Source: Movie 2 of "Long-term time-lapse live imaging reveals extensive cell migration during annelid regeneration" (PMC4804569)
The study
The authors immobilise adults of the small transparent freshwater annelid Pristina leidyi (about 200 µm in diameter) with tetrodotoxin, a sodium channel blocker, amputate the front or rear end with a scalpel, and film the same animal for days.

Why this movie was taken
It is the low-magnification record of a worm after removal of its posterior end; the methods give the posterior cut as after segment 14. The paralysed worm is embedded in agarose under a coverslip in a glass-bottom dish filled with culture water. Single panel, one fixed focal plane, stereomicroscope with an eyepiece camera; no fluorescent marker, colours are those of the unlabelled animal. Anterior is to the left, so the cut end is at the right. Images were taken every 5 min; the file may not keep every one. The red clock shows hours post-amputation (hpa), from 02:00:00 to 73:10:00. No scale bar.

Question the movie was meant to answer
What happens at the cut end and in the neighbouring body over about three days after amputation, and when?

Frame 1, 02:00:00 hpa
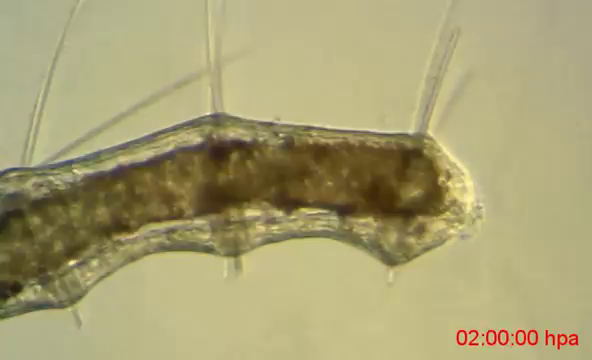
This is the rear stump of an adult *Pristina*, a segmented worm whose thin epidermis and muscle layers surround a fluid-filled body cavity and a straight gut. Each segment bears paired chaeta bundles, so the long dorsal hairs and short ventral chaetae mark out segments here. The brown core is the gut, its colour probably coming from its contents and the chloragogen cells that coat it. The paler strip beneath it should contain the ventral nerve cord, which cannot be resolved here. Intact worms keep adding segments from a growth zone just in front of the tail tip. The cut removed that zone and the anus, so the movie asks how the stump seals and whether it rebuilds a tail. Tetrodotoxin blocks the sodium channels behind nerve impulses, which should keep the body still while cells can still move and divide.

At 2 h the stump already looks largely drawn together: the body wall tapers behind the last chaetae, and a thin, pale, granular cap covers the blunt end of the gut. Muscle contraction probably narrowed the wound, as in other annelids, but that came before filming. Loose, grainy material at the tip is probably damaged cells, and one focal plane cannot prove a complete seal. No blastema, the mound of new tissue that would precede a tail, is visible yet.

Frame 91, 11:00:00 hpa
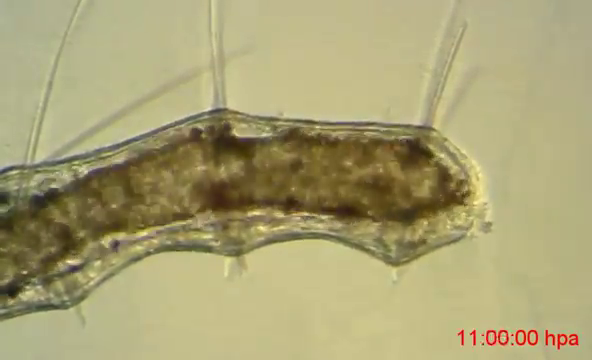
The stump is organising its wound cover rather than growing. Behind the last dorsal chaetae, the grainy edge becomes a smoother, layered wall that curves round towards the tip, as expected if epidermal cells are spreading over the cut and tightening their contacts. The tip does move outward between 2 and about 5 h, by less than a tenth of the body's width, and its dorsal slope fills out; then it stops. The last dorsal chaetae shift backward too, so much of this is probably the stump relaxing after the cut or settling in its mount, not new tissue. The ventral side of the tip remains ragged, with debris attached, so a complete seal is still unproven.

The gut is mobile inside this cover. Its blunt end becomes pointed and reaches towards the tip by about 5 h, then repeatedly pulls back and returns: it is clearly rounded near 7 h and again near 9.5 h, when it leaves a small dark clump behind it, and lies close to the tip at 11 h. Gut muscle probably drives this, since its contractions need not depend on tetrodotoxin-sensitive channels. In other annelids the gut joins the epidermis to form a new anus, but this back-and-forth does not show fusion.

Dark round bodies also appear and shift in the dorsal body cavity one segment forward, probably loose chloragogen cells or coelomocytes. There is still no blastema.

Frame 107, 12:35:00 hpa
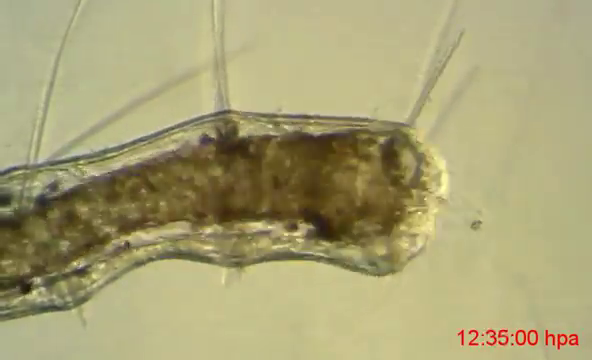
The stump abruptly shortens, probably because longitudinal body-wall muscle contracts. Until 12:25 the tip holds its tapered shape while the gut works inside it: its blunt end shifts back and forth, and dense contents gather in the last segment behind a paler stretch, as local gut contraction could produce. By 12:35, within ten minutes, the tip has pulled forward, the taper has become a blunt, grainy end and the gut bulges to fill it. This is real tissue movement, since the last dorsal chaetae shift at their base while their outer ends and the segments farther forward barely move.

The debris on the ventral tip stays behind, with faint strands trailing towards it. Either the contraction tore it loose, or its release freed a tip it had been anchoring. Tetrodotoxin therefore does not keep this stump entirely still; its muscle may be firing without sodium-channel impulses. The smooth wound cover is less distinct and may have been strained or reopened, but no gut contents clearly escape. This is contraction, with no blastema.

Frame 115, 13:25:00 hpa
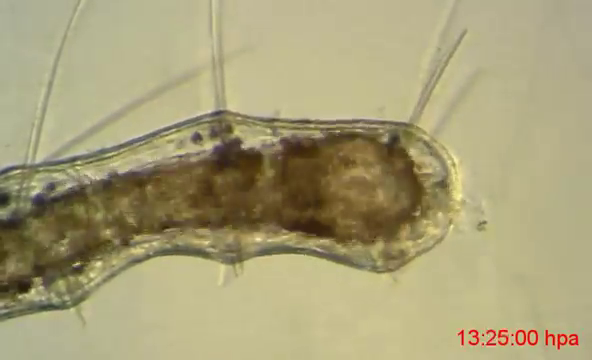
The stump recovers from its contraction by rounding into a smooth dome, which weakens my suggestion that the wound cover had reopened. The grainy end evens out by 12:45, and by 13:00 a thin, layered wall curves continuously from the last dorsal chaetae around the tip. Later change is slight. This is too fast for growth by cell division; the muscle has probably relaxed partly, letting body-cavity fluid push out a cover that already existed, while epidermal cells may tighten it. A wall that holds this shape fits a sealed cavity, though one focal plane still cannot prove it.

A clear space opens between this wall and the gut, crossed by a short strand that may be tissue linking them. The gut keeps working: its end swells into a rounded sac with paler contents, behind a pale narrow band by 13:25 that suggests local contraction. The tip regains a little length but still falls short of the debris, and the dome is not yet a blastema.

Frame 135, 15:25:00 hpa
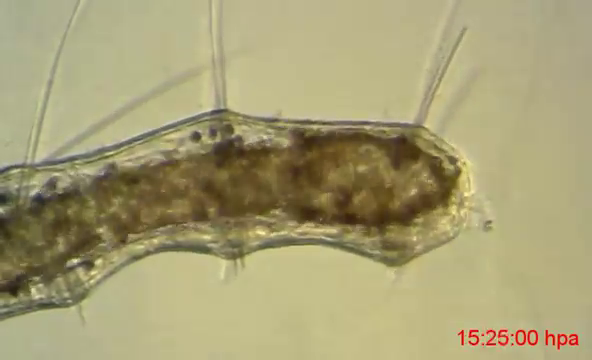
The gut is re-extending to the wound cover while the stump slowly relaxes from its contraction. The base of the last dorsal chaetae shifts back towards the tip as their outer ends stay almost still, so the body wall itself is lengthening, probably as longitudinal muscle loosens. The gut advances much farther than the tip. Its rounded end starts to point at about 14:00, near where the short strand crossed the gap, and the clear space shrinks to a dorsal pocket by 14:45 and almost disappears by 15:25.

The pale narrow band fades as the swollen sac lengthens, so the local gut contraction is probably easing and its contents spreading. The strand may guide or tether the gut, but gut muscle alone could drive this. Because the gut has touched and left the tip before, contact is not yet fusion or an anus.

The dome tapers again, consistent with the gut pressing into it and the wall stretching. The debris moves slightly outward with the tip, so it may still be attached. There is still no blastema.

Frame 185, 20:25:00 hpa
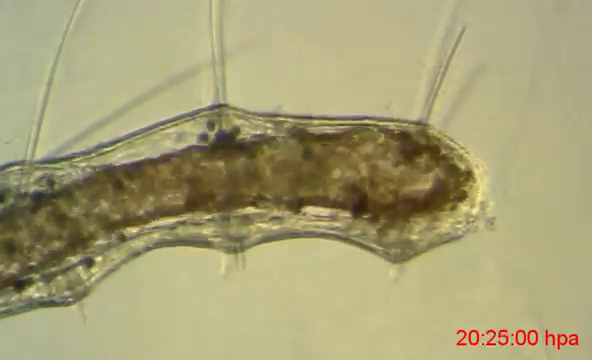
The stump finishes most of its recovery from the contraction, by slow relaxation rather than growth. Over five hours the tip creeps outward without a jump and reaches the debris it had pulled away from, which itself barely moves. The base of the last dorsal chaetae shifts the same way while their outer ends stay almost still, so body-wall muscle is still lengthening. The tip advances farther than that base, so the wound cover is also bulging out, probably pushed by body-cavity fluid or the gut.

The gut becomes a more even tube. The step at the front of its swollen sac smooths out as contents spread, and a clear gap opens on its ventral side near the last segment by 20:25. Its blunt end follows the tip but a pale rim of tissue continues around it, so there is no visible anus.

That rim looks smooth and continuous dorsally, as an established epidermis would. Cells may be dividing or gathering there, but no distinct blastema is visible.

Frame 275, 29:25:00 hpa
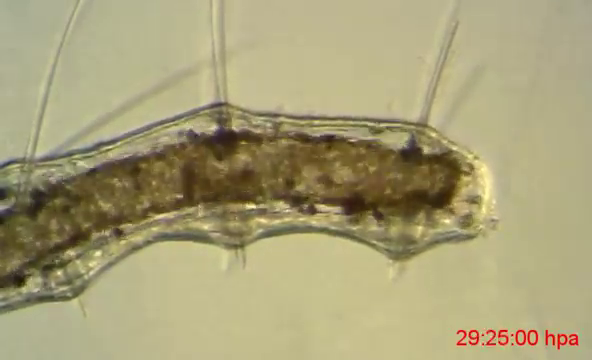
The gut narrows and draws back from the wound cover, opening a translucent zone where a tail bud could form. The gut fills the last segment until about 22:00, then a clear dorsal space opens from 23:25. By 26:25 its end has become blunt, and pale tissue or fluid widens behind it, mostly ventrally. Gut muscle tone or lost contents could explain the slimming; nothing visibly escapes.

The wound cover does not follow the gut inward. Its tip edges outward and its ventral corner squares off while the base of the last chaetae stays almost still, so muscle relaxation explains this less well than before. Dividing or migrating cells may be starting a blastema under the epidermis, but fluid filling the space vacated by the gut could look similar.

Dark bodies, probably chloragogen cells or coelomocytes, collect between the gut and the last dorsal chaetae, and a few appear in the pale tip. The continuous rim still shows no anus.

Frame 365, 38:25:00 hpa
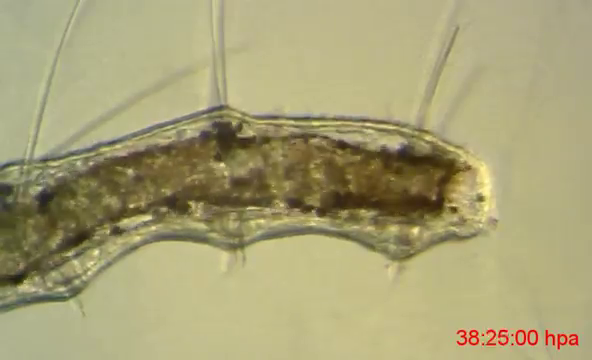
The gut keeps remodelling its shape inside a stump that scarcely lengthens, and the pale terminal zone now spans nearly the full width of the tip. The gut's blunt end creeps forward gradually over these nine hours, without a distinct withdrawal, while the outer tip hardly moves. The small amount of added pale space therefore comes mainly from gut withdrawal, not outgrowth. The zone's granular texture would suit cells gathering beneath the epidermis, an early blastema, and in this species a blastema normally becomes visible between 12 and 24 h (PMC3464666), so the timing fits. Fluid and loose cells remain possible, and cell division cannot be seen.

By 34:00 the gut narrows abruptly in the last segment, opening a dorsal space; the step softens and the space partly refills by 36:45. Local gut contraction moving contents probably explains this. The gut also turns paler and patchier farther forward, perhaps as contents thin.

Dark bodies pile up under the second-last dorsal chaetae and reach towards the body wall, probably chloragogen cells or coelomocytes; their role in repair is unknown here. No anus is visible.

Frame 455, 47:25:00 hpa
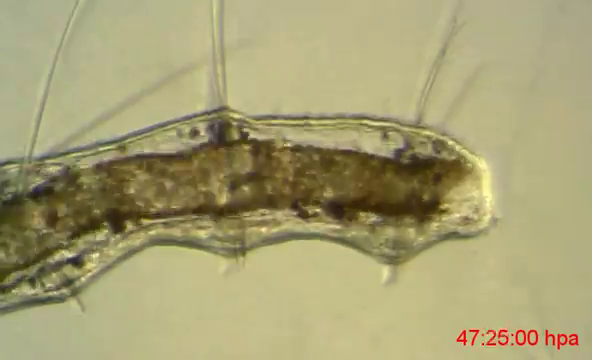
The stump still does not lengthen, but the tissue behind the gut becomes more uniform. The wound cover and the bases of the last chaetae barely move over nine hours, while the gut end loses its square, dark edge. By 47:25 its dorsal side slants close to the wound cover and its ventral side stays back, leaving a pale, finely granular wedge at the ventral tip. The dark bodies seen there at 38:25 are gone, so they have moved away, left the focal plane or been cleared. Cells gathering under the epidermis, an early blastema, would fit, but so would gut tilt, and no anus is visible.

Farther forward the gut stays active. A pale band crosses it behind the second-last dorsal chaetae around 41–43 h, fades, and a fainter one lies beneath those chaetae at 47:25, probably local contractions. By then the gut has sunk from the dorsal wall, widening the body cavity. The clump of dark bodies there loosens and shrinks, with single bodies separating, which suggests loosely held, mobile cells rather than fixed tissue.

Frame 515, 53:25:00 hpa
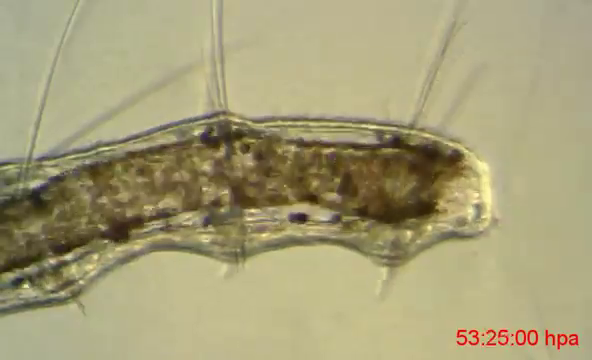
The gut again reshapes the stump, mostly in the last hour, while the tail still does not grow. Until 52:25 it stays low in the last two segments. By 53:25 it swells into a dark, rounded sac in the last segment, filling much of the dorsal space, and rises off the ventral wall farther forward, opening a clear fluid gap. Local gut contraction probably pushed contents backward. The last dorsal chaetae shift slightly forward at their bases while their outer ends stay put, and the tip squares off without advancing, so body-wall muscle probably contracted weakly too.

Single dark bodies beneath the gut change position from hour to hour and lie free in the new gap at 53:25, supporting loose cells, probably coelomocytes or shed chloragogen cells.

The pale ventral wedge persists through all this, which favours real tissue over space left by gut tilt, though fluid remains possible. Small dark bodies reappear in it from 48:25, so those I called gone may only have left the focal plane. No anus is visible.

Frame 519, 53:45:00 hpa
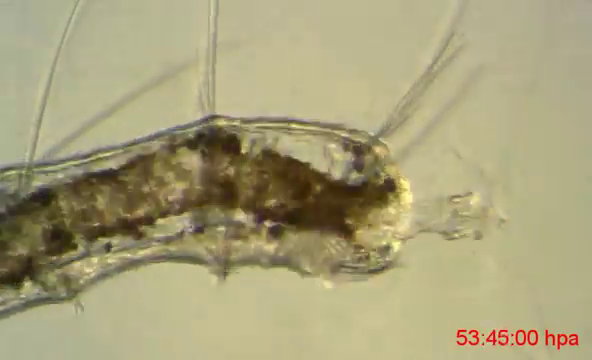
The stump contracts abruptly for a second time, again erasing outward extension rather than growing. The gut changes first: by 53:35 its swollen sac has flattened and drawn away from the dorsal wall, with the tip still extended. By 53:45 the tip has jerked forward, the gut is bent and darker, and the ventral wall is creased. Longitudinal body-wall muscle probably drives this; shortening is greatest at the tip and greater ventrally than dorsally, and even the second-last dorsal chaetae shift slightly at their base. The weak contraction I suggested at 53:25 may have been its beginning.

A translucent, stranded sleeve remains where the tip had been, still joined to it. It is probably mucus, shed cuticle or debris held in the agarose, though material released from the gut or a torn cover cannot be excluded.

The pale terminal tissue and its rim move with the stump, so the tip cover largely holds together. Pale material still separates the dark gut from the rim, consistent with early blastema tissue, but proves neither cell division nor an anus.

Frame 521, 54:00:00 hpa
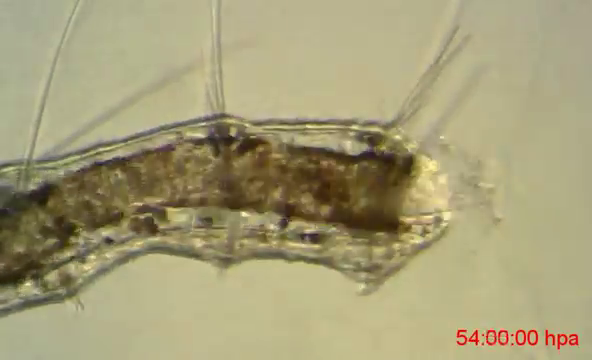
The stump rebounds within 15 minutes, much faster than after the first contraction, when recovery took hours. Longitudinal muscle has probably relaxed, letting body-cavity fluid push the wall back out: the tip regains much of its length, the last dorsal chaetae shift backward at their base, and the second-last pair shifts slightly. The ventral wall now juts out as a sharp corner before slanting to the tip, perhaps at the last ventral chaetae or where it sticks to the agarose.

The bent gut straightens into a broad, evenly filled tube with a square end, shrinking the dorsal space. No gut contents visibly escape.

Pale granular tissue reappears as a broad plug between gut and tip, with a clearer ventral part. Its survival favours a coherent early blastema, although stretching, not growth, explains its sudden widening. The tip advances into the former sleeve, leaving only scattered remnants beyond it, which makes mucus or debris likelier than a torn cover. No anus is visible.

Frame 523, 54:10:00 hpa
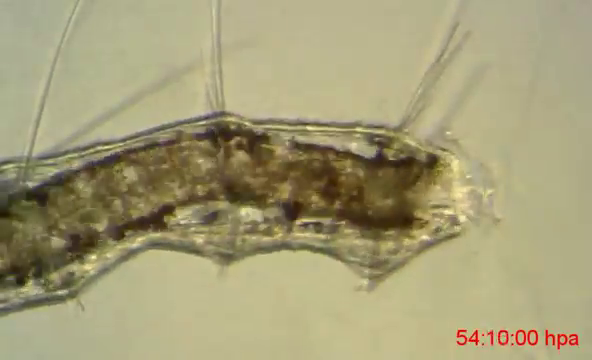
The stump keeps re-extending, more slowly, as longitudinal muscle probably goes on relaxing and body-cavity fluid and the gut push the wall outward. The tip advances into the sleeve remnants and the last dorsal chaetae shift backward at their base, while the second-last pair and the sharp ventral corner barely move. The dorsal wall again slopes smoothly to the tip, which supports an intact cover.

The gut changes more. Its square end becomes a cup: dark dorsal and ventral edges reach backward around a paler centre that blends into the terminal plug. These edges are probably gut wall with its chloragogen coat seen in profile, stretched as the stump lengthens. The contents also look paler and less dense, so they may be spreading as the gut lengthens. Some of the plug could therefore be unpigmented gut end rather than blastema, which makes my reading of it as a coherent early blastema less secure. Nothing visibly escapes, so the cup is not evidence of an open anus.

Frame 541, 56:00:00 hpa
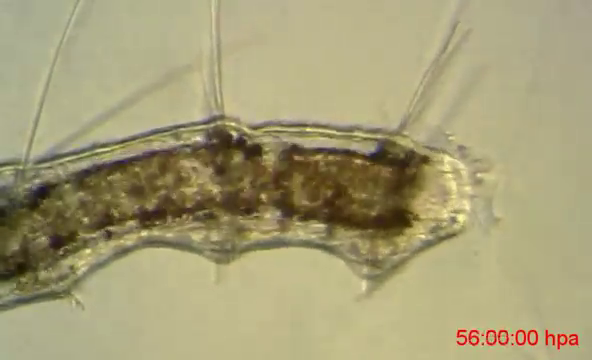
The tip re-forms a smooth, rounded cover while the body wall has almost stopped relaxing: the last dorsal chaetae barely move at their base and the tip gains little length. At 54:45 the tip briefly looks split, with dorsal and ventral lips around a clear cleft, but by 55:10 a continuous rim spans it. The cleft may be a transient opening, either an early anus or a strained wound cover, or merely a fold crossing the focal plane. No gut contents visibly emerge, so an opening is not established.

The gut loses most of its cup shape and its end draws slightly forward, leaving a clearer, pale plug beneath the rim. That sharper boundary makes a separate terminal tissue, possibly early blastema, more plausible again, though an unpigmented gut end remains possible. By 56:00 a pale, narrow band separates the dense last gut portion from the part beneath the second-last dorsal chaetae, probably another local gut contraction. The ventral fluid gap closes as the gut settles lower.

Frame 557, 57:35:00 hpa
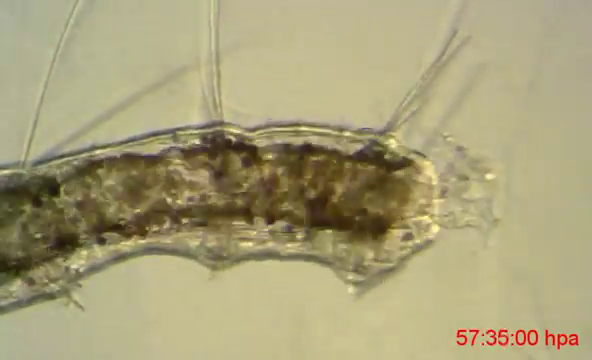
The stump contracts a third time, more mildly, undoing part of its last re-extension. The tip holds its position until 57:25, then within ten minutes, by 57:35, it has pulled forward. The base of the last dorsal chaetae and the ventral corner shift the same way, while the second-last dorsal pair barely moves, so longitudinal body-wall muscle has probably shortened mainly the last segment. The tip recoils more than the gut end, squeezing the pale plug to roughly half its length. Such easy deformation suggests soft tissue or fluid, so the plug's earlier width was no measure of growth.

The rim stays continuous and blunt, with no visible anus or escaping gut contents. A translucent mesh again stays behind where the tip had been, supporting mucus or shed material held in the agarose.

Before this, the pale band across the gut fades by 56:25, partly returns at 56:45 and fades again by 57:10, consistent with repeated local gut contractions. Dark bodies beneath it change position as fluid spaces open ventrally.

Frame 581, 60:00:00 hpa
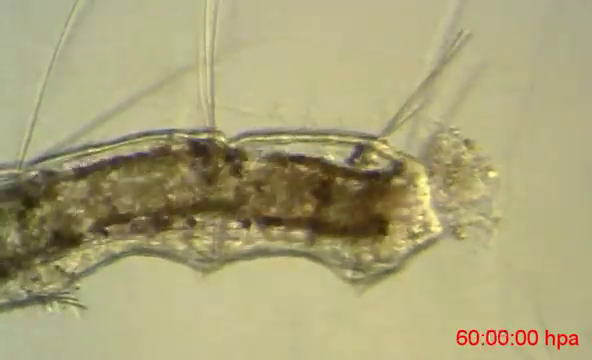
The stump partly rebounds, then slips slightly forward, while the gut does most of the reshaping. By 58:25 the tip regains a little length and the gut end draws forward, and this withdrawal, continuing to 60:00, widens the pale plug again. By 60:00 the dorsal chaetae have shifted forward. In the second-last pair the whole visible shaft moves with its base; in the last pair the base shifts while the outer ends stay nearly still. The last segment is not shortened further, so longitudinal muscle farther forward has probably contracted and drawn the rear body with it. The rim stays continuous but slants, its ventral corner leading. The plug still fits an early blastema, with no growth shown.

The mesh outside the tip thickens into a grainy clump by 58:45 and stays dense. Mucus could be trapping debris or microbes, but cells or gut contents leaking through an unseen opening are possible.

Gut contents shift back and forth in the last segment, probably by local contractions. As the gut sinks dorsally, dark bodies cluster beneath the last chaetae beside a fine strand, perhaps part of a septum; chloragogen cells or coelomocytes could be attached there rather than floating free.

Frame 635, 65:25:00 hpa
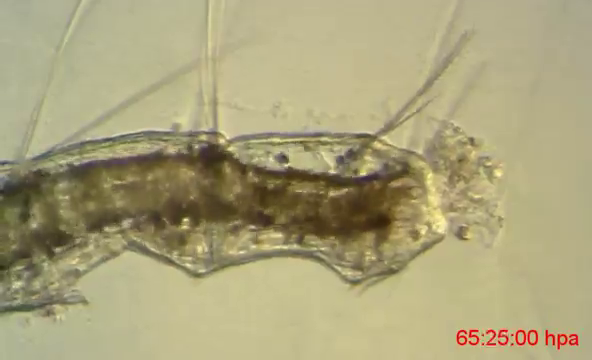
The stump holds its length for more than five hours. The base of the last dorsal chaetae creeps only slightly forward, and the tip keeps its distance from the chaetae and from the external clump. At 64:25 everything in view, clump and chaetae included, shifts together and the focus changes, then partly returns; that is movement of the mount or camera, so the tip's apparent outward step is not growth. The pale plug persists behind a continuous rim at about the same depth, with no visible anus. Cells may be dividing or organising within it, but no lengthening shows it.

The gut is the active part. It shifts contents back and forth, then sinks away from the dorsal wall in the last segment, probably by local contraction of gut muscle. A round dark body lies in the opened space by 65:25 and others change place beneath the gut, supporting some free coelomocytes or chloragogen cells. Others stay near the fine strand, so some are probably attached.

Fine bristle-like tips at the rear ventral corner support its being a ventral chaeta site. The external clump shows round bodies, possibly shed cells or microbes; the new focus makes them clearer, so they need not be new.

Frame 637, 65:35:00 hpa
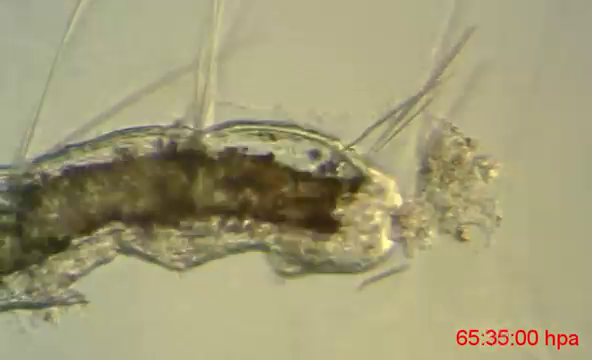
The stump contracts abruptly for a fourth time, after hours of steady length. Within ten minutes the tip jerks forward, the bases of the last dorsal chaetae follow and the second-last pair shifts less, so longitudinal body-wall muscle has probably shortened mainly the last segment. The ventral corner rounds off and moves farthest. A ventral bristle stays behind, apparently outside the body, and some dorsal hairs also look detached from the wall, so agarose-held chaetae may have been pulled from their sacs.

The gut compacts into a darker, square-ended mass and the dorsal wall arches. Unlike in the third contraction, the pale plug keeps roughly its length and looks coarsely granular, favouring cellular tissue, possibly early blastema, over fluid.

The rim now appears notched between a dorsal and a ventral lip, roughly in line with the gut, with grainy material bridging from the notch to the external clump. Gut contents or cells may be leaving through an anus or strained cover, but the bridge could simply be adhering debris stretched by recoil.

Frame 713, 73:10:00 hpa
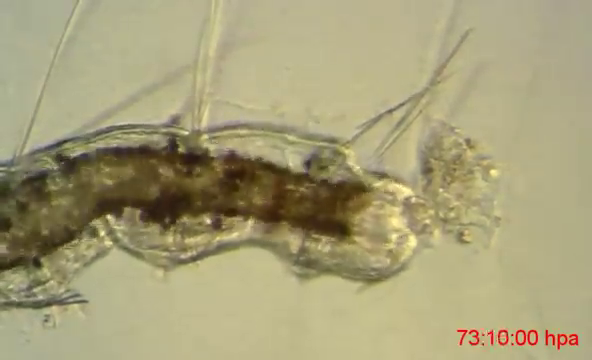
The stump slowly recovers from its fourth contraction, so the movie ends at about three days without clear tail outgrowth. The tip moves outward fastest before about 69:25, then only creeps. The ventral corner shifts back about as far as the tip, so relaxing longitudinal muscle explains most of the lengthening. The base of the last dorsal chaetae stays almost still while the tissue behind it stretches, leaving room for slight growth.

The pale plug survives as a granular mass with a rounded ventral lobe, which favours an early blastema. The notch that appeared with the contraction does not smooth out as the stump relaxes: for more than seven hours the end stays indented between a dorsal and a ventral lip, roughly in line with the gut, and a rounded translucent mass sits in the hollow. By 73:10 fine streaks run through the plug from the gut end towards it. This could be a forming anus, with gut wall reaching it, or a lasting dent where material stuck to the tip; no open passage or outflow is resolved. The bridge to the external clump shortens as the tip approaches and does not grow, favouring stretched debris over continuing leakage.

The gut slims and the ventral fluid space widens around dark bodies. Those beneath the last dorsal chaetae remain clustered, so they are probably attached. A dark strand from gut to ventral corner, visible from 69:25, is probably a chaeta bundle or septum.

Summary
The stump is a fluid-filled muscular tube around a mobile gut, so muscle, cavity fluid and gut movements together set its shape. At 02:00 the body wall already tapers over the cut; by 11:00 a smoother wall curves around the tip. The stump shortens abruptly by 12:35, rounds into a smooth dome by 13:00 and relaxes until about 20:25. From 23:25 the gut slims and by 26:25 has drawn back from the wound cover, leaving pale terminal tissue, probably an early blastema, while the tip edges slightly past its position before the contraction and stays there until 53:25. Further contractions at 53:45, 57:35 and 65:35, probably of longitudinal body-wall muscle, erase outward extension; recovery takes from minutes to hours. The gut shifts its contents throughout, and dark bodies, probably coelomocytes or chloragogen cells, move or cluster in the body cavity. From 65:35 to the end the tip stays indented between a dorsal and a ventral lip, roughly in line with the gut. At 73:10 a granular, rounded mass with fine streaks lies behind the gut. The last old segment is about a quarter shorter than at the start, and there are no new segments and no proven anus.

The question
The movie answers this partly. It clearly times the stump's shape changes: an early cover (02:00 to 13:25), slow recovery (to 20:25), gut withdrawal with pale tissue behind it (23:25 to 53:25), and repeated contractions (53:45, 57:35, 65:35). In the neighbouring body, the gut keeps moving, fluid spaces open and close, and dark bodies change place. Blastema formation is likely but unproven: the pale region appears when a blastema is expected, since in this species one becomes visible 12 to 24 h after amputation (PMC3464666), and it survives contraction, yet gut withdrawal accounts for much of its depth. Complete sealing, cell division, gut–epidermis fusion and a new anus cannot be established in one unlabelled focal plane; the late indentation is only a candidate anus. No segmented tail forms, although adult structure is nearly complete by 3.5 days in other worms of this species (PMC3464666).

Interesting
1. The stump contracts abruptly four times despite tetrodotoxin. The regenerating head end in the study's Movie 1, from another paralysed worm, also jerks, at about 92:45, 102:45 and 119:00, so this is not peculiar to one animal. Muscle may fire through calcium channels, or the drug may be wearing off. I am confident of the shortening, unsure of the cause. Calcium imaging with fresh toxin or calcium-channel blockers, in cut and uncut worms, would test this.

2. Some dark bodies move singly while others stay clustered near the chaetae and a possible septum. They may be free coelomocytes alongside attached chloragogen cells; eleocytes, a nutritive coelomocyte, lie dorsally and around the gut in this species (PMC11014941). The study's magnified recordings also show neoblast-like cells sliding along the nerve cord, which this movie cannot resolve. I am fairly sure of the movement, unsure of identity or role. Labelling, tracking and comparison with uncut embedded worms would help.

3. Pale terminal tissue appears with almost no lasting outgrowth. In Movie 1 the head bud is prominent by 73 h, so being paralysed and mounted in a dish does not by itself prevent outgrowth. Repeated contraction, slow regeneration or declining health could explain the difference, as could the different body end. My confidence is low. EdU labelling and sections, comparing embedded with free worms, would test this and show whether the indentation is an anus. The external clump should also be stained for worm cells and microbes, to separate leakage from trapped debris.

